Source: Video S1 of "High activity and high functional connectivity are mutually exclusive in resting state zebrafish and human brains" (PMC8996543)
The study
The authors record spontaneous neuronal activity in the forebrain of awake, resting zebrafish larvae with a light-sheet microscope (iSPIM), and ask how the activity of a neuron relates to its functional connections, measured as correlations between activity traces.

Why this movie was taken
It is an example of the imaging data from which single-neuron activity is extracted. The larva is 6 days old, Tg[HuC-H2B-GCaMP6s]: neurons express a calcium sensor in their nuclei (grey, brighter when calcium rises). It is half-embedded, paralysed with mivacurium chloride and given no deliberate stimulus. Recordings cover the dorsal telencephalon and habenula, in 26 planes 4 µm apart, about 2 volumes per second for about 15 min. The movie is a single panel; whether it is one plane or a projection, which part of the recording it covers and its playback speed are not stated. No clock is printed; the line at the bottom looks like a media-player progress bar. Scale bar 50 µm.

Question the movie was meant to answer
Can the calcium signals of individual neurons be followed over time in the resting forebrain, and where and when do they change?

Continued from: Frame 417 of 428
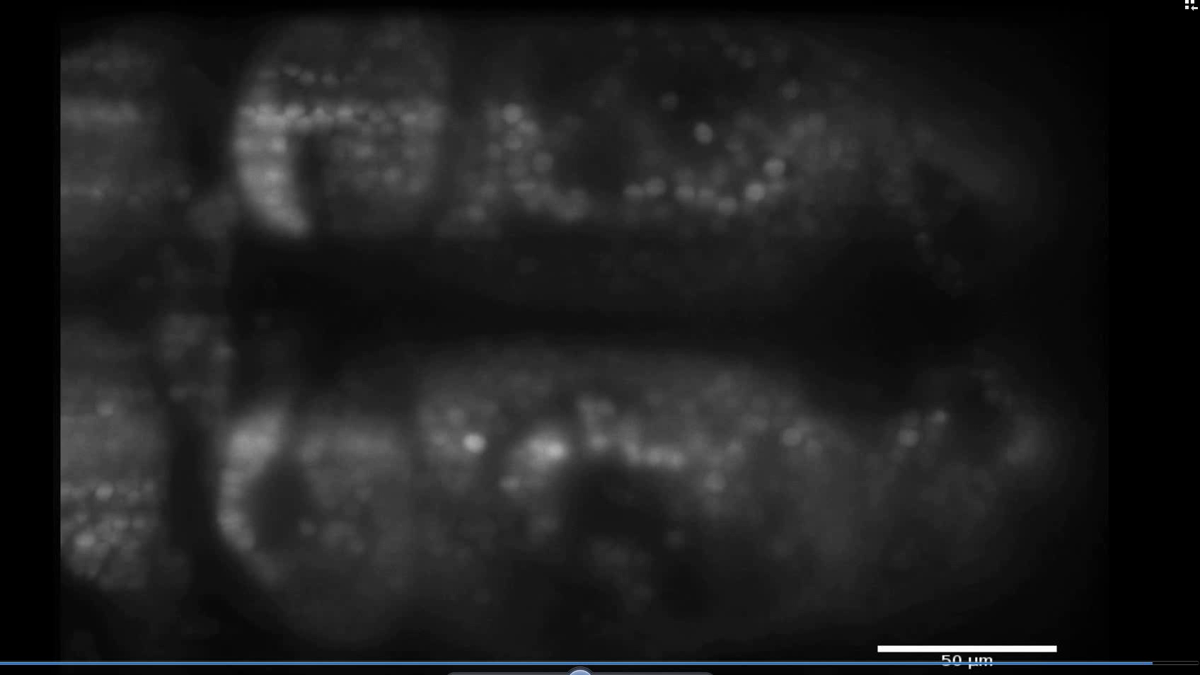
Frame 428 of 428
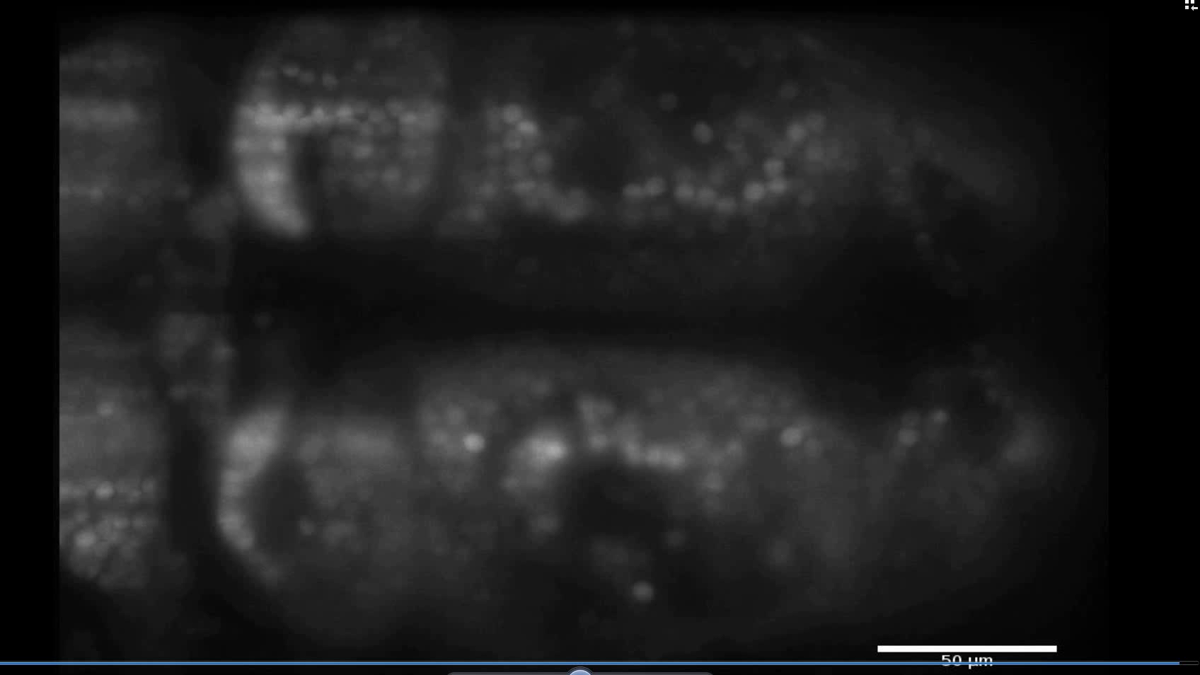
The neuron far lateral to the bright cluster, beyond the dark pocket, starts a new calcium episode just before the movie ends, its strongest so far. Its nucleus is nearly invisible for the first part of the interval, then brightens abruptly and stays high while the faint tissue right beside it barely changes. A nucleus farther forward near the same lobe's lateral side brightens with it, as it did when this neuron first appeared, so the two may share input. This fits bursts of spikes better than a depth shift, and because the decay is not seen, the episode's length is unknown.

Other neurons are clearing calcium. In the opposite lobe, the lateral nucleus that had just risen fades gradually, so its firing was probably brief. The nucleus beside the back of the cluster also dims, and the cell behind the cluster loses the small rise it had just regained. A few nuclei in the front half of the opposite lobe become clearer together, through shared recruitment or a small depth change.

Single-cell episodes can thus be followed in the resting telencephalon, but these images alone do not show which cells are connected.

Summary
Resting forebrain neurons fire without deliberate stimulation. Calcium entering during firing reaches the nucleus, where GCaMP6s reports it as a slow, smoothed signal. Playback speed is unknown, so times are frame numbers. The 428 frames hold only about 90 distinct images, and a typical transient halves in about three of them; since such transients should last seconds, the movie probably covers nearer a minute than the full recording.

Throughout, single neurons in both lobes rose and faded on different schedules, usually brightening faster than they dimmed, as expected of spike bursts followed by calcium clearance. The frontmost cell of the row ahead of the cluster rose by frame 85, fluctuated, and flared again near 245. A cell behind the cluster fired near 206, 259, 290 and 330, then faded with a small late recovery. The cluster's front cell was too bright on the display to judge until about frame 200; it then dipped, recovered near 283 and declined to the end. The rest of the cluster dimmed slowly all along. Much of that slow dimming is shared by habenula and tectum on the same bright band, so changing illumination, bleaching or drift probably contributes.

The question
Largely yes in the telencephalon for quick changes, but not for slow ones. Separate nuclei can be followed through repeated rises and falls: the cell medial to the cluster near 100 and again by 191, the cell behind it several times, and a far lateral cell at 139, 244, about 374 and 422. Their neighbours stay steady, which favours calcium over a depth shift. Onsets are scattered through both lobes and the whole movie, with no more coincidence than chance would give in the cells that could be traced. Crowded, probably habenular nuclei partly merge and are harder to follow. The cell pattern, most of all in the tectum, changes gradually from start to end, so slow fades and slow appearances remain ambiguous. Exact timing, firing rates and connections cannot be read from these images.

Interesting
First, firing patterns differ between cells: some flare once, while the cell behind the cluster fires a series of bursts close enough that its signal stays raised from about frame 259 to 360. This could reflect bursting versus sparse firing, or differences in input. I am fairly sure of the difference, not of its cause. Electrical recording from imaged cells would test it.

Second, the bright cluster has no equally bright counterpart across the midline, but it lies on a bright line that continues through the habenula and tectum on its side. Uneven light-sheet illumination, known to cause stripes and false correlations (PMC6158350), is a simpler explanation than a one-sided active group, so my confidence in true asymmetry is very low. Illumination from several angles, several larvae and a second, calcium-insensitive nuclear marker would help.

Third, the far lateral neuron fires four times at the same place with quiet periods between, and another lateral nucleus about 37 µm away joins it at 139 and 422 but not clearly in the two weaker episodes. Recurrence is well supported; shared input that recruits the second cell only in strong episodes is a guess. Longer, drift-corrected volumes would test whether the pair recurs.

